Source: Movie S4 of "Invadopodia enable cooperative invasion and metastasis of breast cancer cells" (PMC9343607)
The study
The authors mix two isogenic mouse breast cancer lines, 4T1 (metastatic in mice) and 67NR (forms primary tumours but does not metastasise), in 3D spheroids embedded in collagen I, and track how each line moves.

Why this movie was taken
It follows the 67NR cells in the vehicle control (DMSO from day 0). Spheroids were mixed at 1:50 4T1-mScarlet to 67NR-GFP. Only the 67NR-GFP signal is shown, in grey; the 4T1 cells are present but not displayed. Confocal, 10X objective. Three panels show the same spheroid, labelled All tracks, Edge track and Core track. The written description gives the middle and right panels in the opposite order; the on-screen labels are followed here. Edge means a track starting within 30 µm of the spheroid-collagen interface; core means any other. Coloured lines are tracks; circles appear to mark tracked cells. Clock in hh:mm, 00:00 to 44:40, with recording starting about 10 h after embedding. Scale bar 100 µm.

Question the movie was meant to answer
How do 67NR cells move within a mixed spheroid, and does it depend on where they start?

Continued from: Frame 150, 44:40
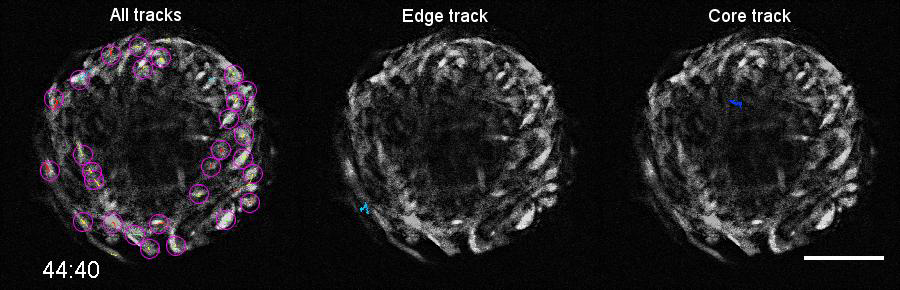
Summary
The 67NR spheroid behaves mainly as a cohesive mass: its cells deform and change neighbours, but they do not disperse into the collagen. Cell-cell adhesion probably restrains them while actomyosin drives shape change; neither is labelled here. In other cultures 67NR cells lack detectable E-cadherin but have N-cadherin (PMC11391819), a possible source of that cohesion. At 00:00 the boundary is round, with only a few bulges. Rim cells then slide along the interface, with local streaming at the upper left by 12:00 and individual shifts of roughly 15–30 µm from 28:20 to 41:00, while the spheroid as a whole does not rotate. Two cells round up and abruptly become two-lobed, one at the lower-left rim (02:00–02:40) and one inside (07:00–07:40); both could be divisions, but neither is proven. Early protrusions are mostly transient: the right-hand bulge spreads along the margin by 16:00, and the upper-left bulge shrinks by 21:20. From about 30:00 a right-side cell, or a joined pair, forms a rod pointing toward the core, extended by 33:00 and fading after 40:00. From about 38:00 the lower rim changes: blunt fingers reach roughly 20–25 µm into the collagen, and a slender cell comes to lie across a 10–15 µm dark gap. At 44:40 the main mass, widened from about 280 to 300 µm, is still closed and no long strand has formed.

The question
Largely answered for this spheroid. 67NR cells move locally and mostly along the surface, with little entry into collagen until shallow projections appear after 38:00. Movement depends modestly on starting position. Tracks starting within 30 µm of the interface cover about 4–6 µm in 2 h, against nearly 4 µm for deeper starts (about 80–90 and 50 tracks), and movement falls gradually with depth. Edge tracks also tend to run more along the interface than across it. Few deep tracks move more than 10 µm outward, and a few rim tracks end more than 40 µm inside. The core example stays deep inside throughout, although the written description calls it core to edge; each example spans only about a cell width. The dim core yields few tracks, cells changing depth can be lost, some large shifts may be track swaps, and tracks from one spheroid are not independent. With no 67NR-only spheroid and 4T1 cells undisplayed, their influence cannot be judged.

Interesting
1. Rim cells glide and align along the interface, sometimes in opposite directions (44:20). Surface tension or circumferentially arranged collagen could guide them. I am fairly confident of the motion, not of its cause. Test: image collagen by reflectance in 3D while inhibiting myosin or blocking integrins.

2. Some cells extend processes toward the core, notably the right-side rod (30:00–40:00). Protrusion may follow neighbours or an undisplayed 4T1 cell rather than matrix. My confidence is moderate for the shape and low for cell identity. Test: sparse membrane and F-actin labelling, with the 4T1 channel shown.

3. Fingers and a slender cell appear outside the lower rim only after about 38 h of recording (38:00–44:40), then hold rather than lengthen. They may grip collagen but lack the proteolysis or traction to go deeper, have had too little time, or follow an undisplayed 4T1 cell. My confidence is fairly high that they project and low for the reason. Test: longer 3D imaging with a cleaved-collagen probe and traction mapping, with and without 4T1 cells.

